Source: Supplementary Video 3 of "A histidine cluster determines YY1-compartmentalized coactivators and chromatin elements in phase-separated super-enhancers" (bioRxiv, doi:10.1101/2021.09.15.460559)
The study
The authors ask whether YY1 and proteins that work with it, such as the coactivator EP300, form condensates, using purified proteins in vitro and human cell lines. Sequence algorithms predicted five intrinsically disordered regions (IDRs) in human EP300; each was fused to EGFP, made in E. coli and purified.

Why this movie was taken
It is part of the in vitro characterisation of one fragment, IDR5, from the C-terminal part of EP300. There are no cells: the green signal is the EGFP-EP300-IDR5 protein in solution between a slide and a coverslip. The usual assay buffer contains 125 mM NaCl and 10% PEG-8000 as crowding agent, imaged with a 60x objective; the exact conditions and protein concentration for this movie are not stated. Single panel; a white arrowhead marks a place to watch. Scale bar 25 µm. No clock is printed and the frame interval is not given.

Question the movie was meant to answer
How do the green droplets behave over time, particularly near the arrowhead?

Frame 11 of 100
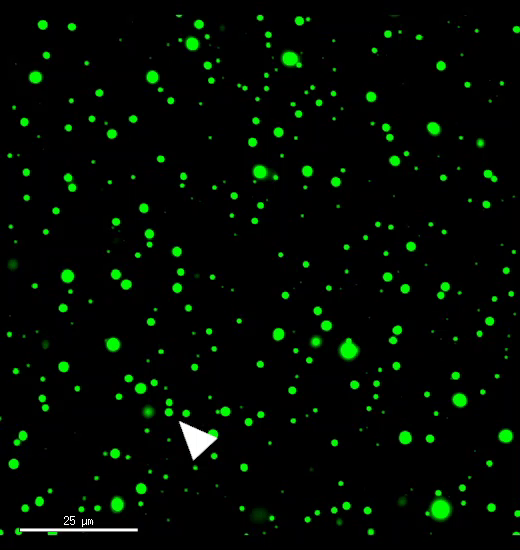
The EP300 fragment IDR5 has already separated into two phases, a protein-rich one held in droplets and a dilute one around them. EP300's C-terminal region is known to be rich in glutamine and proline and largely lacks a stable fold. Such chains can hold one another through many weak, short-lived contacts, and PEG, if used here as in the usual assay, favours this by crowding the protein. EGFP reports where the fragment is; the dark surroundings show strong enrichment in the droplets, though their flat, probably saturated signal prevents a concentration estimate.

Nearly all the condensates are round, from below 1 µm to about 4–5 µm across, as expected if surface tension shapes a liquid, but a round outline alone does not prove fluidity. Most lie in one focal plane, probably settled near the glass, while a few blurred ones seem to be at other heights. The mixed sizes suggest that growth, by fusion or by uptake of dissolved protein, is under way or has already happened.

The test is whether droplets that meet merge and relax into one sphere, as liquids do, or stick as gel-like clumps. Just beyond the arrowhead's tip, two small droplets lie almost in contact with a third nearby, all still separate.

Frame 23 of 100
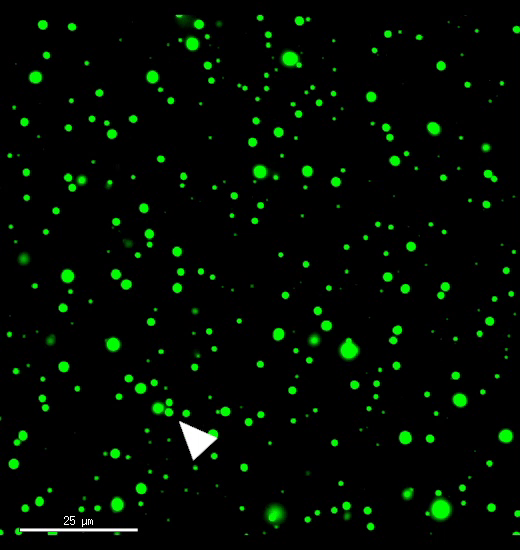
The suspended droplets are still moving and settling, while those in the focal plane hardly move, which suggests that these rest on or adhere to the glass. By the arrowhead, a droplet that was blurred beside the pair has come into focus and drifted about 2 µm toward it; it now lies almost against the pair, with no merging yet. It is a better candidate for fusion than the earlier trio, whose members have not moved.

Several other blurred droplets shift the same way, so weak flow probably carries them while Brownian motion scatters them and gravity brings most down. One droplet goes the other way, from sharp to blurred, so not all are firmly held. Changing brightness here reflects height in the focal plane, not protein uptake.

The settled droplets keep their sizes, so growth from dissolved protein is undetectable over this interval. A small droplet still sits on the rim of a large one, either stuck there or merely overlapping at another height, so fluidity remains untested.

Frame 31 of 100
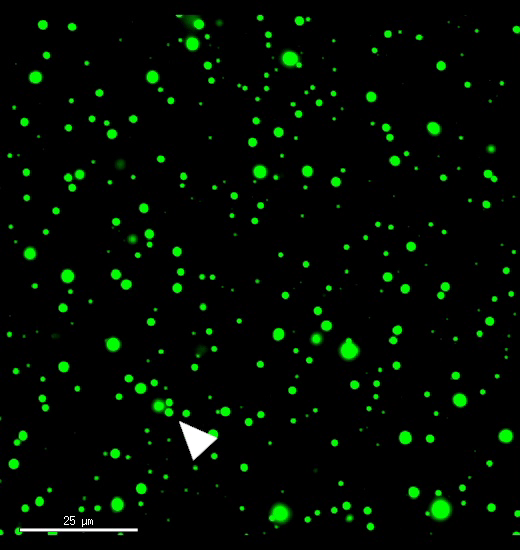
The suspended droplets are still settling, and no merger has occurred at the arrowhead. The late-arriving droplet has shifted less than 0.5 µm and keeps a hazy rim, so it is probably still slightly above or below the neighbouring pair; lying close in projection does not establish contact.

Elsewhere, several blurred droplets have drifted 1–2 µm in roughly the same direction and sharpened at the focal plane, while others fade or newly appear out of focus. This supports weak flow plus sedimentation. One sharp, small droplet has also moved about 1 µm toward a neighbour, so not every droplet in this plane is pinned.

Near the bottom, a large droplet that overlapped a smaller one has come into focus and shifted, leaving the small one distinct at its rim: overlap there did not produce fusion. A second overlapping pair, near the largest droplet, ended differently. Its blurred member jumped about 1.2 µm onto its tiny sharp neighbour, became sharp, and then did not move measurably, although it had been jittering by tenths of a micrometre before. So sudden a stop suggests capture, by the glass or by the fixed neighbour. Fusion with that neighbour is probable but unproven, because the larger droplet would also simply hide it.

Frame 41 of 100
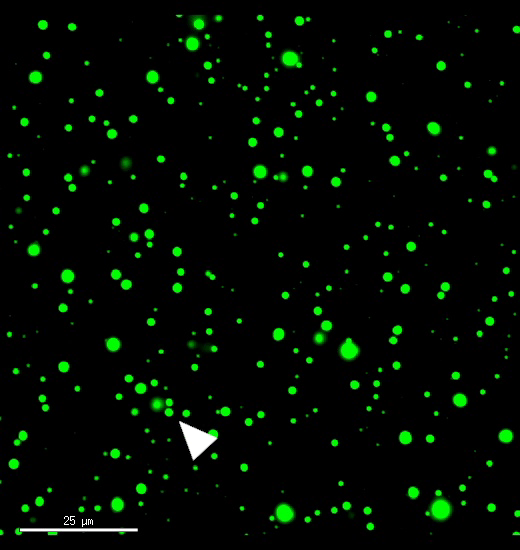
The condensates at the arrowhead still have not fused, and the late-arriving droplet has moved further from the focal plane of its neighbours. It blurred and dimmed strongly, then partly recovered, while shifting less than 1 µm sideways. That fits a droplet bobbing freely beside the pair rather than bound to it. Meanwhile another droplet has come into focus about 5 µm away.

Others behave similarly: one that was nearly sharp has blurred while drifting about 1.5 µm, so my picture of mostly one-way settling was too simple; thermal motion and weak flow also lift droplets. Sharp droplets move too, including two large ones that travelled about 1 µm in the general drift direction, so focus does not prove attachment to the glass. One of these has now cleared the small droplet it overlapped, confirming they never merged.

Further up, a small droplet has reached its neighbour's edge, but the two remain distinguishable. Without certain contact at equal height, this does not show resistance to fusion.

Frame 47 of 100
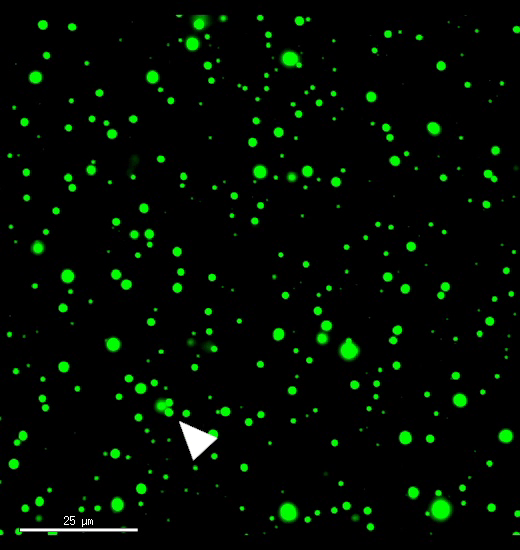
The first convincing fusion has now occurred, almost 30 µm from the arrowhead group. A loose droplet about 1.2 µm across, which had been hovering in and out of focus beside a fixed one of about 1 µm, came into focus touching it, and from one image to the next the two became one round, sharp droplet. Its diameter, about 1.4 µm, is what their summed volumes predict; it stays centred near the fixed partner, and no halo or second droplet appears beside it, so simple hiding is unlikely. The IDR5 chains probably exchanged contacts across the touching surfaces, while surface tension drew the joined mass into a sphere. Liquid-like behaviour is therefore supported, but without a known frame interval its viscosity cannot be estimated.

At the arrowhead, the hazy droplet has moved about 1 µm toward the pair and now overlaps both members' edges in projection, yet all remain distinguishable. It is probably still at a different height. Elsewhere, a drifting droplet slid almost 2 µm away from a small neighbour without merging, showing that apparent proximity alone is not enough.

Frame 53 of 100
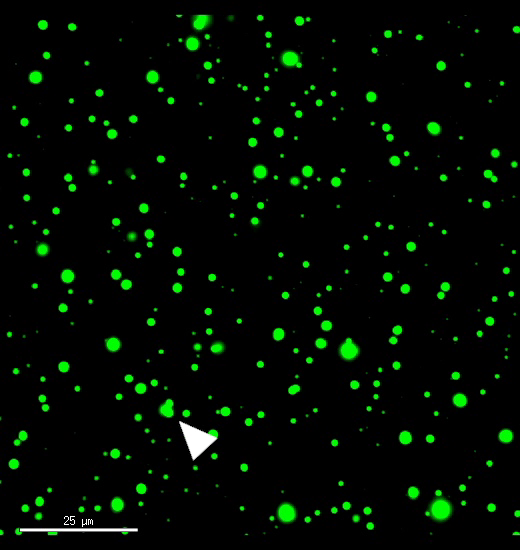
At the arrowhead, the late-arriving droplet has probably reached its neighbours' height and may be starting to coalesce with the lower one. It slid about 1 µm onto that droplet and sharpened, and the two now share one lumpy outline, with the upper droplet as a bump. If IDR5 is exchanging across a true contact, surface tension should next round this body; stacked droplets would separate again or keep their lobes.

Other meetings are less clear. A faint droplet drifted onto a sharp one above the arrowhead, leaving an elongated, hazy body. Farther along, a second lobe came into focus beside a round droplet, making a peanut shape that already shortened from about 2.7 to 2.6 µm over the next image, so coalescence may have begun. That hidden partner had betrayed itself beforehand as a growing haze around the round droplet. The pair that merged earlier shows no such haze and remains one sharp sphere, so hiding is an unlikely explanation there and the fusion reading holds.

Meanwhile, one droplet drifted about 1 µm away from a close neighbour and sharpened, so those two had not bound firmly.

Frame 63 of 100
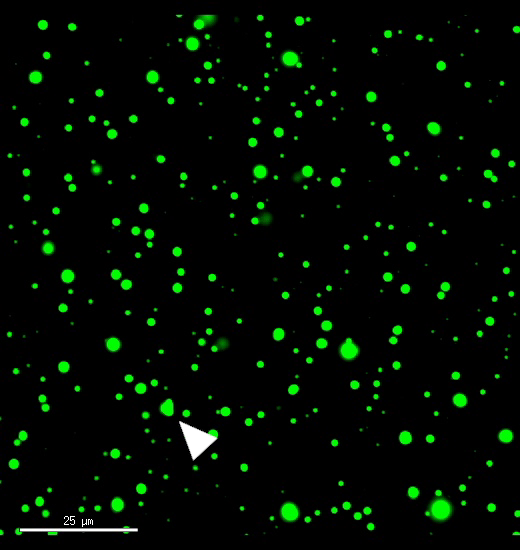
At the arrowhead, the IDR5 condensates are now probably fusing. For about half the interval the late-arriving droplet and the pair kept a notched, knobbed outline; then, within about three successive images, the notch on the exposed side, about 0.25 µm deep, filled, leaving one sharp, smooth-edged teardrop whose tip marks the former upper droplet. All three therefore seem to be joining, not just the lower two as I first suggested. A filling neck is what surface tension produces when protein flows between touching droplets, and simple overlap would normally keep the creases. The body is not yet round, so either relaxation is unfinished or contact with the glass resists it.

The peanut-shaped pair farther along has likewise become a single, slightly oval droplet, mostly within the first image step, its length-to-width ratio falling from about 1.5 to 1.25, consistent with fusion.

At least three loose droplets elsewhere, which had jittered by 0.1–0.7 µm per image, came to rest in focus and then moved by no more than about 0.1 µm, usually far less. This is direct support for capture by a surface, probably the glass. Overlap alone behaves differently: the hazy body above the arrowhead has separated into a sharp droplet and a fading, blurred one that drifted off.

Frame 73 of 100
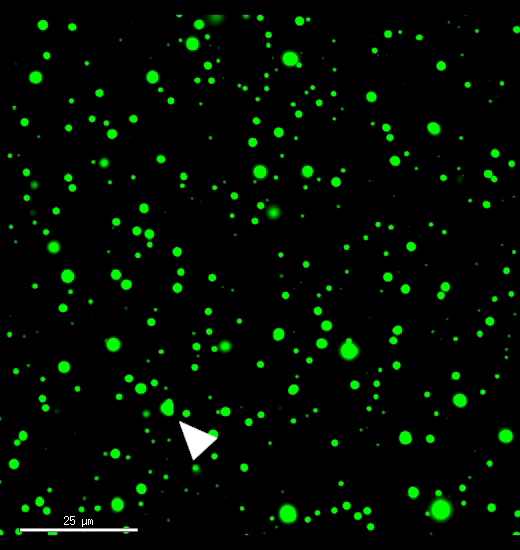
The condensate at the arrowhead has nearly stalled short of a sphere: its tip and base stay put, and only its flat flank bulges outward, by about 0.06 µm, although its notches had filled quickly just before. A freely suspended liquid droplet should keep rounding under surface tension, so either adhesion to the glass is pinning its edge or the IDR5 network inside is too viscous, or partly gelled, to relax at this pace. Pinning seems likelier given the fast neck filling and the fixed ends, but saturated signal could also hide a crease between droplets that never fully joined. The slightly oval body from the peanut-shaped pair has rounded little if at all, and the largest nearby droplet keeps the small knob on its rim.

Away from these bodies, several droplets keep drifting 1–2 µm in different directions, so Brownian motion matters as well as flow. One slid clear of a small neighbour it had overlapped. A faint droplet's haze slipped behind the edge of a sharp one without giving it a lasting lobe, so it probably passed to another height rather than fused. One fixed droplet, however, widened from about 2.3 to 2.5 µm late in the interval with no visible partner. Uptake of an out-of-focus droplet could explain that, as could one hidden directly behind it.

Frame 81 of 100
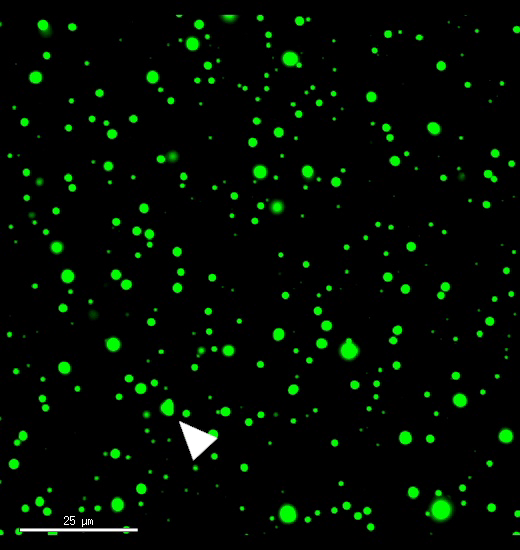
The arrowhead condensate remains arrested as a teardrop, with neither its tip nor its position changing measurably, while free droplets elsewhere wander by about 1 µm. That immobility favours adhesion to the glass as what holds its outline, though a stiffened IDR5 network or a crease hidden by saturation would look the same. The oval body farther along and the knob on the large nearby droplet also persist, so no further rounding is resolved.

Elsewhere droplets are exchanging between heights, without a clear new fusion. Two blurred droplets drifted about 1 µm and sharpened, each ending slightly farther from a small neighbour, so these pairs were not bound. Conversely, a sharp droplet about 14 µm above the arrowhead moved off in growing steps, about 1 µm in all, and blurred; it had jittered throughout, so it was probably loose near the focal plane rather than held. New hazy droplets now lie beside sharp ones, but at different heights. Most sharp, settled droplets do not visibly grow, so ripening through dissolved protein remains undetectable; the one that widened late in the previous interval keeps its larger size.

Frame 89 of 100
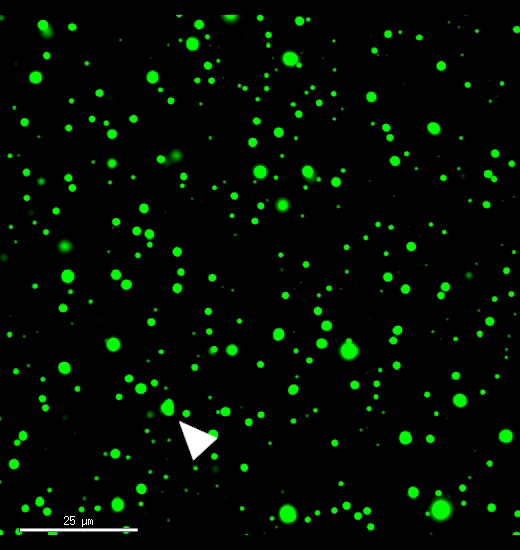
The IDR5 droplets now behave as two populations: most sharp ones stay fixed, while the loose ones drift together. At least six loose droplets, large and small, moved about 0.7–1.7 µm in nearly the same direction. Weak flow therefore seems to dominate over Brownian motion here, although the previous notes showed more scattered movement. Their immobile neighbours in the same flow are probably adhering to the glass.

The arrowhead teardrop belongs to the fixed population, its tip and base unmoved and its flank creeping outward by less than 0.05 µm, which adds a little support for pinning. A faint droplet beside it has drifted about 0.7 µm closer but dimmed, so it is probably leaving focus rather than approaching contact.

A faint droplet that had slipped behind a larger sharp one has re-emerged as a haze on the opposite side: it probably passed at another height without joining. A clearer encounter lies above and beyond the arrowhead: a small droplet travelled about 1.6 µm to a sharp small neighbour and now overlaps its edge. It grew hazier on arrival and the neighbour did not enlarge, so it is probably passing at another height. No new fusion is established.

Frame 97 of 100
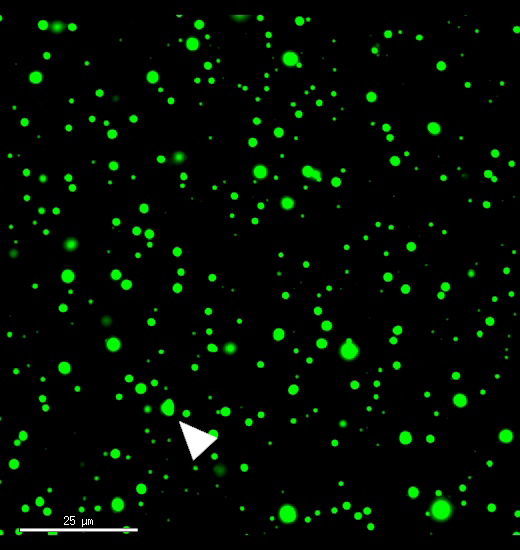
The IDR5 droplets are probably coalescing at one new site. In the small pair above the arrowhead, which I had read as droplets passing at different heights, the hazy partner first dropped out of view, then a single sharp, smooth-edged oval about 2 µm long appeared within about a frame. It has stayed oval since, so either it is slow to round, possibly because it is held by the glass, or saturation hides a crease between two touching droplets.

Higher up, a drifting droplet has sharpened between a larger droplet and a small one, making a chain with notches still visible. This resembles the arrowhead group before its notches filled, but contact is unproven.

The arrowhead teardrop is unchanged. The faint droplet beside it did not leave focus as I expected; it sharpened but remains separate. Most loose droplets still drift about 1–2 µm together, consistent with weak flow, while fixed neighbours stay put. One crossed between two sharp droplets without joining either.

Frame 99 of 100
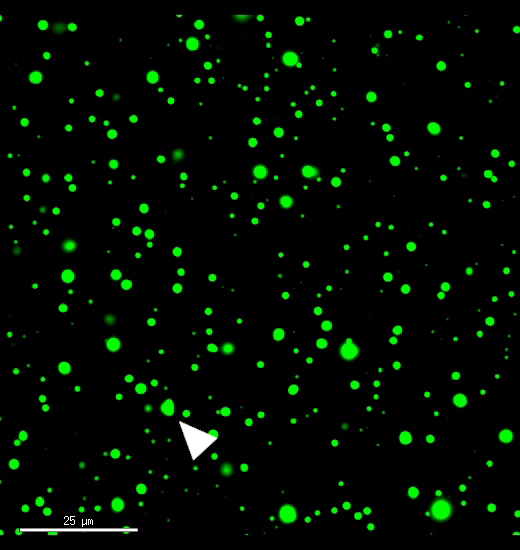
The chain of three IDR5 droplets in the upper part of the field has come apart, so its notched outline was not a fusion in progress. The middle droplet moved away from the small one, leaving it distinct, and now lies hazily over the larger droplet's edge, probably at a different height.

Loose droplets elsewhere moved up to about 1.4 µm in differing directions, some sharpening and others dimming. Over this short interval, thermal motion is therefore more evident than the shared drift I described earlier. The faint droplet beside the arrowhead teardrop has dimmed again without joining it.

The teardrop and the 2 µm oval above it keep their shapes. By the end, the rapid notch filling at the arrowhead remains the best evidence for liquid-like coalescence, but rounding is incomplete. Adhesion to the glass probably restrains these bodies, although a stiffened interior or a crease hidden by saturation cannot be excluded.

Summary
The purified EP300 fragment IDR5 is already phase-separated by frame 11, with EGFP marking protein-rich, mostly round droplets in a protein-poor solution. Weak contacts between its disordered chains, favoured by crowding if PEG was present, probably hold the droplets together, while surface tension rounds them. No clock is given, so times are frame numbers; each image is shown for two frames, so there are only 45 distinct images.

Most sharp droplets stay fixed to about 0.01 µm per image, probably adhering to the glass. Loose ones jitter by about 0.3 µm per image along each axis and drift together by about 0.12 µm, consistent with thermal motion on a weak flow. Several come into focus and then stop abruptly (near frames 29, 43 and 55–59), as if captured by a surface. At the arrowhead, a hazy droplet hovers beside a fixed pair through frame 47 and joins it in a notched group by 51–53. The exposed notch fills between about 57 and 63, leaving a smooth teardrop that is still not round at 99. A small pair elsewhere, touching at 41, is one round droplet at 43 with the volume of both. Many overlaps instead separate again. Settled droplets mostly keep their size, though one widened from about 2.2 to 2.5 µm after frame 57.

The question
The movie answers partly. Near the arrowhead, a mobile droplet meets two fixed ones and the three probably coalesce: their notches fill, leaving one smooth-edged teardrop by frame 63. This supports liquid-like behaviour. Rounding then slows greatly but does not quite stop: from frame 63 to 99 the flat flank bulges by about 0.14 µm while tip and base stay fixed. Elsewhere, other probable fusions occur at frames 41–43, 51–63 and 91–93, and possibly at 29; most droplets simply persist, drift or pass one another. Saturated signal, a single focal plane and unknown frame interval prevent proof of full mixing or an estimate of viscosity.

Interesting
Slow, incomplete rounding: the teardrop and two oval bodies persist, as does a knob on a large droplet, whereas the small pair fused by 43 looks round. Fixed ends with a creeping free flank suggest glass pinning; slower relaxation of larger bodies or partial gelation could contribute. In the companion movie of EP300-IDR3, a droplet joining a fixed one also fills its neck and stays pear-shaped to oval, while the YY1 pair, one of whose members moves before contact, ends nearer to round. I am fairly sure of the shapes, moderately of pinning. Unsaturated z-stacks, FRAP and fusion of suspended droplets in optical traps would separate these explanations.

Fixed and mobile droplets coexist. Adhesion may limit encounters between droplets, yet it also holds partners in place for arrivals. Other work finds that glass contact can alter condensate properties and that common coatings often do not prevent it (PMC11145189). I am sure of the two behaviours and fairly sure of capture; that glass does it is inferred. Better-passivated coverslips, contact-angle measurements and controlled flow would test it.

Submicron droplets survive beside much larger ones from frame 11 to 99. Slow protein exchange, low dilute-phase concentration or a short movie could prevent visible ripening. I am fairly sure they persist, but not why. Longer timed recordings, dilute-phase measurements and mixing droplets carrying two different labels would help.

